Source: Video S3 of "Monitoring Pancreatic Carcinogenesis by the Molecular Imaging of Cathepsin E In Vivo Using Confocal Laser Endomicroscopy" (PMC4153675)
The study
The authors place a particle of the carcinogen DMBA in the tail of the pancreas of male SD rats to induce pancreatic lesions, and test whether a probe activated by the protease cathepsin E (CTSE) can be used to follow the tissue in living animals.

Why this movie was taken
It belongs to a series of live recordings made at day 0 and every 30 days up to day 150; this one is from day 60. Probe B (a CTSE-cleavable peptide with fluorescein on polylysine, quenched until cut) was injected into a vein 72 h earlier. A handheld confocal endomicroscope probe was then put through a small abdominal incision onto the pancreas of the anaesthetised rat (excitation 488 nm, detection 505–585 nm). There is a single oval field of view in false colour; the paper gives no colour key, but brighter signal should mean more activated probe. The printed clock runs from about 1 to 6 s. Scale bar 20 µm.

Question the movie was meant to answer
At this time point, is there activated-probe signal in the pancreas, and how are its brightness and distribution arranged across the field?

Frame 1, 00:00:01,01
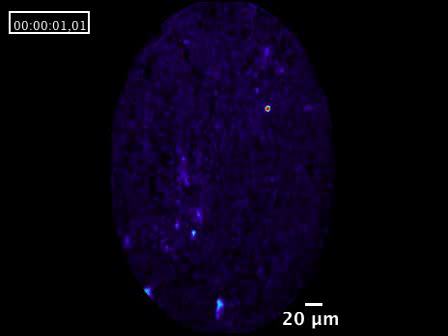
The system is the living pancreas of a rat that has carried a DMBA particle in its tail for 60 days. Normal pancreas is mostly enzyme-secreting acini drained by ducts, within a capillary-rich stroma. In other work, cathepsin E, an aspartic protease active mainly in acidic endosomes, is scarce in normal pancreas but rises in precursor ductal lesions and carcinoma; some immune cells also make it. Probe B must leave the blood, reach cells and probably be endocytosed before the protease cuts its peptide and frees fluorescein from quenching. The recording therefore asks where that cleavage has occurred 72 h after injection.

At present, activated probe appears sparse and focal. Most of the tissue, roughly 250 by 380 µm, stays near background, while scattered foci stand out. Most are only a few micrometres across, suiting single cells or endosome clusters; one is elongated, about 25 µm. Several weaker foci form a loose string, perhaps following a duct, vessel or stromal strand, though no acinar or ductal outlines are resolved to decide. One isolated, round spot about 6 µm wide is far the brightest. It could be a cell loaded with cleaved probe, such as a macrophage, but autofluorescence or a probe-tip artefact is possible. This pattern suggests patchy protease activity, without establishing a lesion.

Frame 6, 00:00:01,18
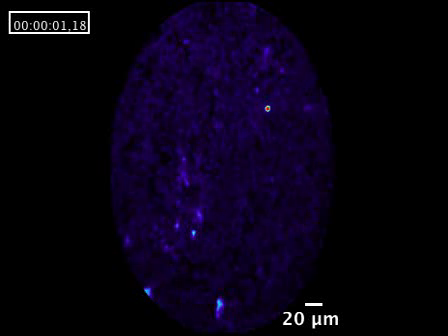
The pancreas does not visibly change over this interval of about 0.17 s. Every focus, including the loose string, the elongated one and the very bright round spot, keeps its place and brightness. The faint grain between them also repeats from scan to scan, with smaller random changes on top. Much of that grain recurs at the same places in recordings from other days of this series, so it probably comes from the fibre bundle and should not be read as tissue structure.

The stillness of the foci says something about where the signal sits. Blood cells in capillaries typically travel at hundreds of micrometres per second, so freely circulating fluorescent cells should have shifted by tens of micrometres. The foci are therefore more likely held in place, probably as cleaved probe retained inside resident cells or bound in the stroma after 72 h. No new cleavage would be expected to show, since uptake and proteolysis build up signal over hours.

Immobility does not rule out autofluorescent deposits. It also cannot clear the brightest spot as a probe-tip artefact: that would need the tissue to move, with breathing for example, and the spot to move with it.

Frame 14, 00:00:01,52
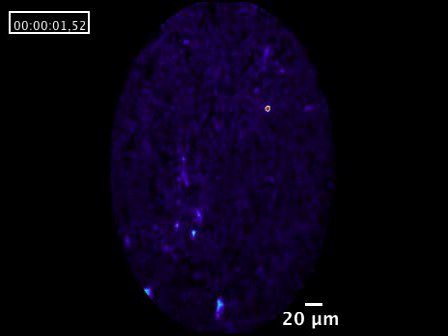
The pancreas again shows no resolved change over about 0.34 s. The scattered foci, the loose string and the brightest round spot hold their positions, and the small fluctuations in faint foci and in the dim texture between them are no larger than flicker. The distribution of activated probe therefore still looks sparse and focal.

The stillness is now more informative. An anaesthetised rat's heart typically beats several times a second, so this interval probably spans one or more beats, yet no focus shifts with a pulse. Breathing is slower, and the roughly half second seen so far may not cover a full cycle. Gentle contact may be pinning the tissue against the endomicroscope, which would suit cleaved probe retained in resident cells or stroma. The earlier notes applied the artefact caution mainly to the brightest spot, but it extends to every fixed focus, since material stuck to the tip would also stay put.

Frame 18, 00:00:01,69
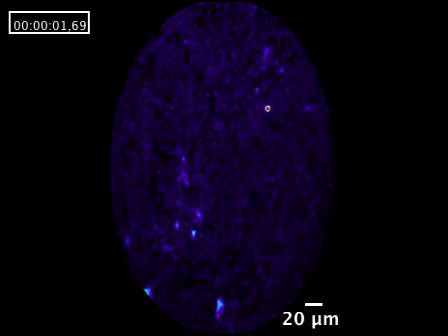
The pancreas again shows no resolved change over about 0.17 s. Activated probe stays in the same sparse foci, and the slight differences in the weaker ones are within flicker, so there is no sign of cells moving or of signal being gained or lost.

The tissue has now held still for nearly 0.7 s. Anaesthetised rats often breathe about once a second, so this may approach a full breath but cannot be assumed to cover one. Retained signal in resident cells or stroma, and material fixed to the tip, both remain possible.

The dim tissue between the foci is also informative: no bright vessel lumens and no passing dark blood-cell shadows stand out there. This fits little activated probe in the plasma 72 h after injection, probably because free probe has cleared or remains quenched, although weak plasma signal could be lost in the noise.

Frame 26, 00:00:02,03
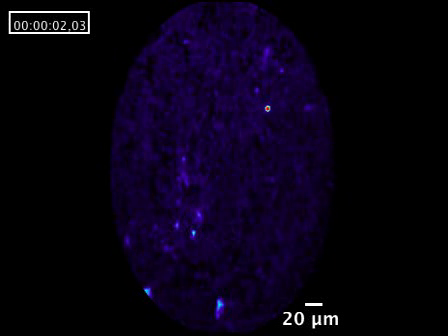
The pancreas still shows no resolved change over about 0.34 s. The same sparse foci hold their positions and brightness, and the dim grain between them repeats with only small random changes.

The stillness now spans about one second, roughly one breath at a common anaesthetised rate, so gentle contact pinning the tissue, a pause between breaths, or material stuck to the tip all remain possible.

This stillness does not argue against an endosomal home for the activated probe. In other cells, endosomes carried by motors move at about a micrometre per second, and in short runs, so any such shift here would be near the resolution limit. Cells crawling through the stroma would be slower still. The foci also show no clear fading under the laser, so their brightness differences look stable over this second. These differences could reflect how much cleaved probe has accumulated at each site, but focal depth and autofluorescence could also contribute.

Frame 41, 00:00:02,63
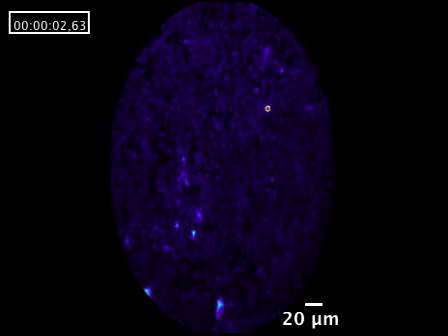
The pancreas again shows no resolved change over about 0.6 s. The foci of activated probe stay in place, and a weak focus beside the brightest spot varies only within flicker. The stillness now totals about 1.6 s, longer than one breath at a common anaesthetised rate. That makes a simple pause between breaths less likely, but does not separate tissue pinned by contact from material on the tip.

The dim tissue also bears on which cells cut the probe. Acini are typically a few tens of micrometres across and fill most of the gland, so widespread cleavage in acinar cells should probably give a repeating mosaic of bright clusters. None is resolved here, which fits the scarcity of cathepsin E known in normal acinar tissue and suggests activation is limited to a minority of sites. Poor probe delivery or a display scaled to the brightest spot could also hide weak acinar signal, and the faint background may include cellular flavin autofluorescence.

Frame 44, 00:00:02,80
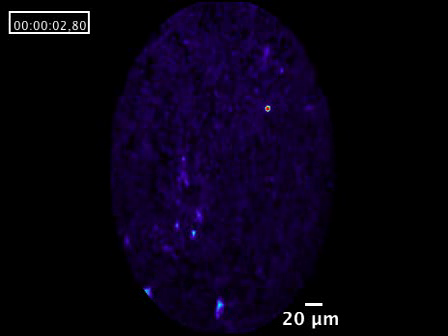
The pancreas shows no resolved change over about 0.17 s. The foci of activated probe, including the loose string and the brightest round spot, keep their places, and the dim tissue between them varies only within flicker. The stillness now totals about 1.8 s and still does not separate pinned tissue from material on the tip.

The chemistry of the reporter adds a caution about reading brightness as protease activity. Cathepsin E works best in acid, but fluorescein loses much of its emission as pH falls below about 6.5. Cleaved probe still inside acidic endosomes would therefore glow weakly, and the brighter foci could mark sites where more fragments have accumulated or have reached a more neutral compartment. Some dim tissue may thus hold activated probe that is under-reported. Related proteases such as cathepsin D could also contribute if the peptide is not fully selective, and these frames cannot test that.

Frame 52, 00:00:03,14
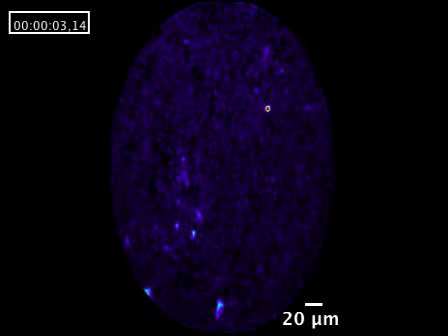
The pancreas shows no resolved change over about 0.34 s, and the foci of activated probe remain in place, bringing the stillness to about 2.1 s.

The dim field does show a hint of structure. A narrow dark streak, roughly 30 µm long and a few micrometres wide, lies between the loose string and the brightest spot and holds steady contrast from scan to scan. A capillary could look like this, since haemoglobin absorbs blue excitation and red cells do not fluoresce. The same streak, however, lies at the same place in recordings from other days of this series, where the fluorescent foci are arranged differently. Uneven light collection across the fibre bundle is therefore the better explanation, and the streak is not evidence of a vessel, a cleft or blood flow. The bright foci do not recur at their places in those recordings, so they are not permanent flaws of the endomicroscope, although debris from this session could still account for some of them.

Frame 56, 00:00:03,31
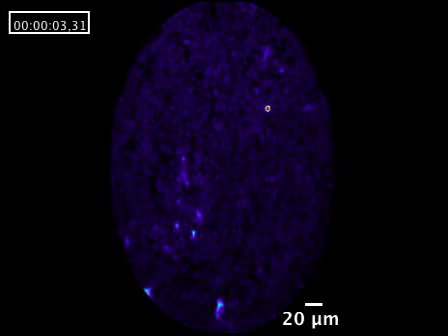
The pancreas shows no resolved change over about 0.17 s. Activated probe remains in the same sparse foci, and the dark streak and dim grain between them stay as before, as expected of a fixed pattern from the fibre bundle. The stillness now totals about 2.3 s.

Each focus probably reflects a balance between cleavage and loss, rather than protease activity alone. Cutting the peptide should release small fluorescein-bearing fragments from the large polylysine carrier. If they escaped a cell they would be expected to diffuse away and wash into the blood long before 72 h, so compact foci would favour fragments trapped inside vesicles or bound to cell components. A cell with strong retention could then outshine one with more active cathepsin E. Autofluorescent granules or material on the tip would look equally compact, so retention remains an inference.

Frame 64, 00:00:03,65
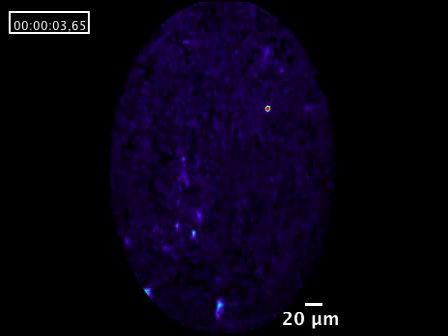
The pancreas keeps its main pattern of activated probe, with the loose string, the elongated focus and the brightest round spot essentially unchanged over about 0.34 s, or about 2.6 s in total. One weak focus, about 25 µm from the brightest spot, behaves differently. It declines through this interval and by 3.65 s is almost lost in the background, below its earlier range of flicker.

A loss of cleaved probe this fast would be hard to explain, because clearance and proteolysis take far longer and bleaching should not pick out one dim site. A slight change in depth could do it, since a focus a few micrometres across may leave a thin optical section while brighter or thicker sources nearby stay visible. The elongated focus and one focus at the lower end of the string may also have crept by about half a micrometre, close to what can be resolved. This could be the start of a slow slip of the tissue, but it is too small to be sure.

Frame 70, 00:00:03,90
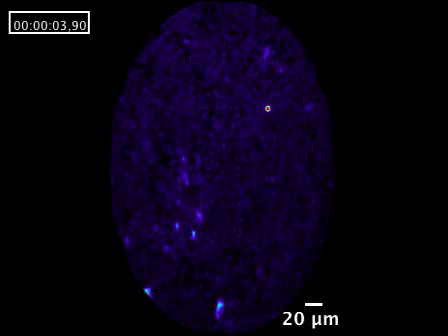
The pancreas keeps the same arrangement of activated probe over about 0.25 s, and the brightest spot has not moved by more than about 0.1 µm. A strong focus at the lower end of the loose string has begun to creep, by about 0.6 µm from its starting place, and its peak is slightly weaker. The elongated focus and another string focus are offset by about 0.7 µm. The weak focus beside the brightest spot stays almost lost. A slow slip of part of the tissue under the endomicroscope would explain these small offsets, and it argues that those foci lie in tissue rather than on the tip.

The elongated focus is consistently brighter toward one end. If it is a single cell, this asymmetry could reflect cleaved probe packed into late endosomes and lysosomes, which in many cells gather beside the nucleus near the centrosome. A macrophage or a spindle-shaped stromal cell could look like this, as could two touching cells or one cell tilted through the focal plane. No nucleus or cell border is resolved, so the cell type, and any link to an early ductal lesion, remains a guess.

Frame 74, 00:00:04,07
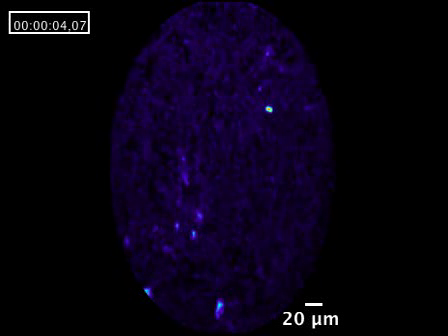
The pancreas gives its first abrupt movement, around the brightest spot. That spot shifts by about 2 µm, turns from round to oval and loses peak brightness while spreading over a larger area. The weak focus about 25 µm away, which had nearly vanished, reappears about 4 µm from its old place, displaced broadly the same way as the spot. A weak elongated focus some 65 µm beyond becomes more compact and shifts about 1.6 µm in a similar direction. The upper part of the loose string stays put, while the lower string focus and the long focus at the field margin only continue their slow creep, now nearly 1 µm.

A local slip or tilt of the tissue, from breathing, pulse or hand pressure, would explain the shared shift and the focus returning to the optical plane. The apparent speed is too fast for a crawling cell or typical endosome transport, but may not be a true tissue speed. Endomicroscopes interpolate between separate fibres (PMC7316691), so a small source sliding slowly could seem to hop as one fibre hands it to the next. The oval, dimmer phase suits light shared between neighbours, not probe loss.

The brightest spot is now less likely to be fixed to the tip, though loose debris remains possible.

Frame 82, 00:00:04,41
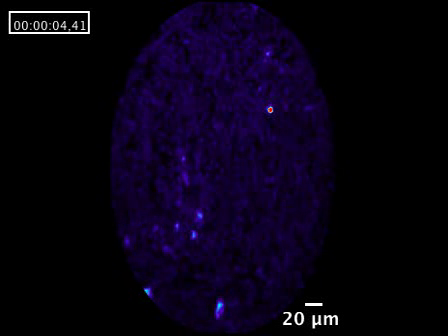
The tissue, or whatever carries the brightest spot, keeps going the same way and then settles in a new place. The spot moves a further 1.5 µm, mostly within the first 0.1 s, for a total of about 3.5 µm. It regains its round shape and peak brightness and does not go back. Such fast recovery rules out lasting loss or bleaching of cleaved probe. It fits a slip or a hand-over between imaging fibres.

Because the displacement lasts, a heartbeat, a twitch or a tremor that springs back is a weaker explanation than a lasting slip, though a slow breath could still reverse it. The weak elongated focus about 65 µm away is now at its sharpest, while the small focus about 25 µm away gradually weakens, so sites at different depths may be crossing the optical plane.

The movement also reaches the string. Its strong lower focus has drifted about 1.6 µm and dimmed, a neighbour has shifted about 1 µm and brightened, and the long focus at the field margin has moved about 1.4 µm. The upper string and a bright focus at the field edge stay put. Activated probe remains sparse and focal, and shifting focus explains these brightness changes better than new cleavage.

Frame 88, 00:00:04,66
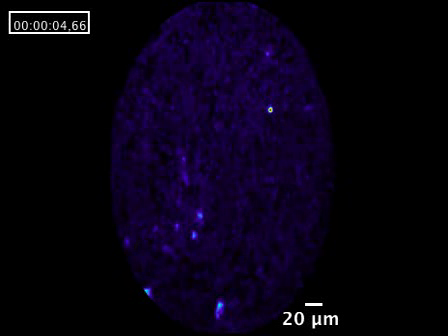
The pancreas keeps its sparse pattern of activated probe, but the brightest spot dims abruptly. It stays at full brightness until about 4.58 s, then loses its peak by 4.66 s without a resolved sideways shift, and its outline shrinks by about a fifth. Nearby weak foci fade over the same interval. The one 25 µm away sinks to background, another about 45 µm away is nearly lost, and the weak elongated focus 65 µm away declines from its sharpest state.

Several neighbouring sites weakening together suit a change in depth or contact in this part of the tissue better than events inside one cell. Loss of cleaved probe is less likely: proteolysis and clearance are far slower, and bleaching should not suddenly pick out one spot. A vesicle emptying its contents could dim this fast, but no spreading signal appears. The spot's apparent dark core should not be read as a nucleus or hollow vesicle, because false colour and compression could create it.

Elsewhere the slow slip continues: the strong lower string focus has drifted about 2 µm and the long marginal focus about 1.7 µm, while the upper string and the bright edge focus hold their places. Whether the brightest spot recovers will help separate these explanations.

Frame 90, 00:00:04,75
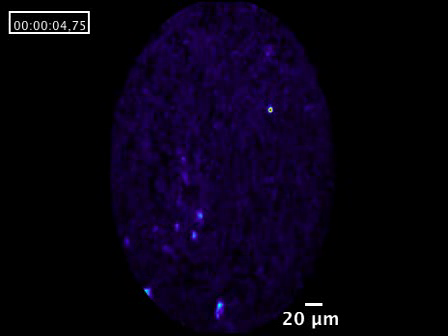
The pancreas shows little change over about 0.09 s. The brightest spot keeps its place, its smaller outline and its ringed appearance, so its altered state outlasts a single scan but has not yet reversed. A source only a few micrometres wide, blurred by the fibre bundle, should be brightest at its centre, so the ring probably reflects the false-colour scale. The smaller outline does not depend on reading that core, and it supports a real fall in collected light.

The weak elongated focus about 65 µm from the spot weakens further and becomes more diffuse, now below its earlier steady level. Its decline alongside the spot's dim state again suits this part of the tissue leaving the focal plane. Cleavage or clearance of probe should be far slower. The slow creep of the lower string continues, and activated probe remains sparse and focal across the field.

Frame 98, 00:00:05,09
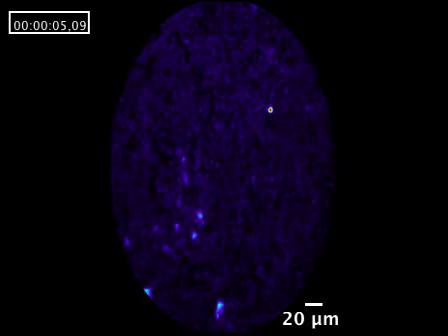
The brightest site in the pancreas begins to return to its earlier appearance, so its altered state was probably temporary. The spot keeps its ringed look until about 5.00 s, then its core starts to change back by 5.09 s without moving, about 0.4 s after the dimming began. A vesicle that had emptied, or bleached fluorescein, should not refill in under 0.1 s, and new cleavage would build up far more slowly. Loss and renewed activation of probe therefore now look unlikely. A slight change in depth or coupling to the imaging fibres remains the better guess, and the false-colour scale could exaggerate a small intensity change near its top.

Other sites change too. The weak elongated focus about 65 µm from the spot fades nearly to background, and a new weak focus, absent a moment ago, emerges by 5.00 s about 80 µm from the spot. The strong lower string focus has now drifted about 2.6 µm, while the upper string and the bright edge focus stay put. Foci leaving and entering view as part of the tissue slips suit a shifting optical section, so these changes are not evidence of altered protease activity. The overall pattern is still sparse, focal signal.

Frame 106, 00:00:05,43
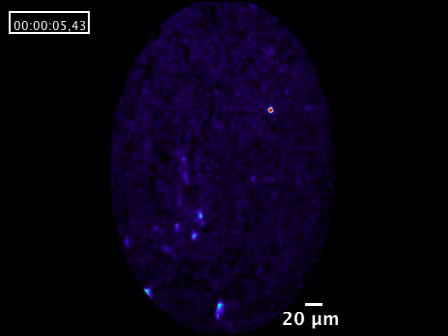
The brightest site in the pancreas finishes returning to its earlier appearance with almost no movement, at most about 0.4 µm. Its core stays partly restored until about 5.26 s, then fills out by 5.34 s and holds, so the change by 5.09 s was only the first part of the recovery. Its outline also regains its earlier size. Soft tissue settling back under the endomicroscope could cause such a stepped return, though the false-colour scale could also turn a smooth change into steps. Cleaved probe was therefore probably retained at this site throughout, with only its detection varying.

The weak focus that emerged about 80 µm from the spot becomes clearer. It appeared within a fraction of a second in tissue that is slipping, so a source coming into focus is likelier than new cleavage. The weak elongated focus about 65 µm away stays almost lost, so the recovery of the spot is not a simple return of the whole region to its earlier depth. The lower string continues its slow creep, while the upper string and edge focus hold. Activated probe remains sparse and focal.

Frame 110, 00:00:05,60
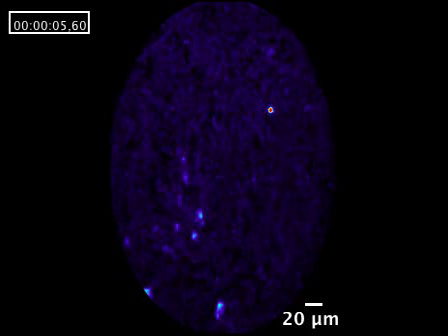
The pancreas shows no abrupt change in its lasting foci of activated probe over about 0.17 s. The brightest spot keeps its restored core without moving, so recovery at that site appears complete. The weak focus about 80 µm from it loses some brightness but stays clearly above its surroundings, so it is more than a passing flicker. The weak elongated focus about 65 µm away strengthens slightly from its faint level.

Apart from the isolated brightest spot, the lasting foci gather in one part of the field. In other work, DMBA implants in rats gave pancreatitis as well as ductal lesions (PMC3871567), so such a patch could hold probe-retaining macrophages, altered ductal cells or both. Uneven probe delivery or tissue contact could produce the same clustering, and without resolved cell borders the source of the signal remains a guess.

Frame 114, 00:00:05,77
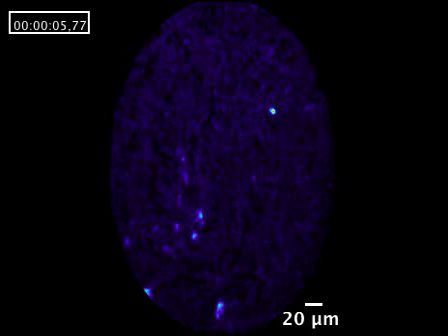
The site around the brightest spot jumps again. The spot shifts about 2.5 to 3 µm between 5.60 and 5.68 s, in the same general direction as the move near 4.07 s, turns from round to oval and loses peak signal. It then holds its new place while its core partly recovers by 5.77 s. The apparent speed of about 30 µm/s is far beyond cell crawling or typical endosome transport, so passive displacement is more likely than a change in cleaved probe.

Two lasting steps of similar size and direction are poor evidence for a heartbeat or breath that swings back. They fit a slip that is progressing in one direction. The lower string focus and the long marginal focus, now displaced about 3 and 2.3 µm, have crept over the same seconds without a matching jump. One reading is that the spot lies in looser tissue that slips in steps. Another is that a small source slides slowly and is handed from one imaging fibre to the next, so its steps need not be true tissue speeds.

The upper string and the bright edge focus do not move, so they may be better pinned or stuck to the tip. Activated probe remains sparse and focal.

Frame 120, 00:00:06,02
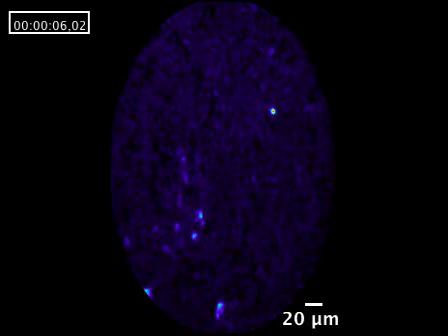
The site around the brightest spot settles in its new position instead of moving back. Between 5.77 and about 6.02 s the spot becomes somewhat rounder and its core fills in, with no further shift beyond about 0.3 µm. A stretched cell or a loss of cleaved probe is therefore unlikely; small changes in depth or fibre coupling as the contact relaxed would do. The spot now lies almost 7 µm from its first place, all gained in one general direction, so a progressive slip of tissue or loose debris is likelier than a pulse, though a slow breath could still reverse it.

The lower string focus and the long marginal focus end about 3 and 2.5 µm from where they began, while the upper string and the bright edge focus have not moved. The weak elongated focus about 70 µm from the spot is slightly clearer again, and the weak focus about 80 µm away declines a little.

Over these five seconds the pancreas shows lasting signal at only a few sites. This fits patchy cathepsin E activity at day 60, but without resolved cells or an uninjected control it cannot separate early lesions from macrophages, autofluorescence or material on the tip.

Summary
The system is the pancreas of a living rat 60 days after DMBA implantation. Cathepsin E, working mainly in acidic endosomes, should cleave Probe B and free its fluorescein, and cells may then retain the fragments. For about the first 2.5 s the foci hold still, with signal sparse across a dim field. This fits retained cleaved probe, since cleavage builds up over hours.

From about 3.5 s part of the tissue appears to slip. The strong lower focus of the loose string and the long marginal focus creep steadily, reaching about 3 and 2.5 µm by 6.02 s. The brightest spot moves in two steps, near 4.0–4.2 s and 5.68 s, always in the same general direction, and ends almost 7 µm away. It dims from 4.66 s and recovers by 5.34 s. Weak foci near it fade to background or nearly so, a new weak focus emerges about 80 µm away near 5.0 s, and one lower string focus brightens. Passive tissue deformation with a changing focal plane explains this better than new protease activity or cell crawling.

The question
The movie answers this partly. Focal signal consistent with activated probe is present throughout. Most of the field stays dim, one isolated spot about 6–8 µm wide is brightest, and weaker foci gather mainly in one part of the field, including a loose string and an elongated focus about 25 µm long. Local brightness and position vary with time, although the sparse distribution persists. The dim grain and a dark streak recur at the same places in the day-30 and day-90 recordings, so they probably come from the fibre bundle, not the tissue.

Counted the same way, single scans here show 10–16 clear foci, against none or one in the normal-pancreas recording, up to five at day 30 and 23–32 at day 90. These are single fields with unknown display settings, so the rise is suggestive only. The movie cannot prove that the signal is cleaved probe or comes from cathepsin E, identify the cells, or show a lesion. It includes no uninjected control or colour key.

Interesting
First, the brightest spot and its weak neighbours shift broadly together and the lower string creeps, while the upper string and a focus at the field edge do not move. This could mean that tissue regions differ in stiffness or attachment, perhaps through fibrosis, or that some fixed foci sit on the tip. The steps of the spot may also be a slow slide passed from fibre to fibre. I am confident of the unequal motion but unsure of its cause. Moving the tip deliberately, recording respiration and staining collagen would test it.

Second, a lower string focus brightens from about 4.2 s while its neighbour dims, and weak foci near the brightest spot disappear. Refocusing is likelier than cleavage or loss of probe; confidence is moderate. Depth stacks and a cathepsin E inhibitor would separate them.

Third, the compact foci without an acinar mosaic could be probe-laden macrophages, which are known to hold cathepsin E in endosomes (PMC3855462), or isolated altered ductal cells. Confidence is low. Staining the imaged site for cathepsin E, CD68 and cytokeratin 19, with uninjected and uncleavable-probe controls, would help identify them.

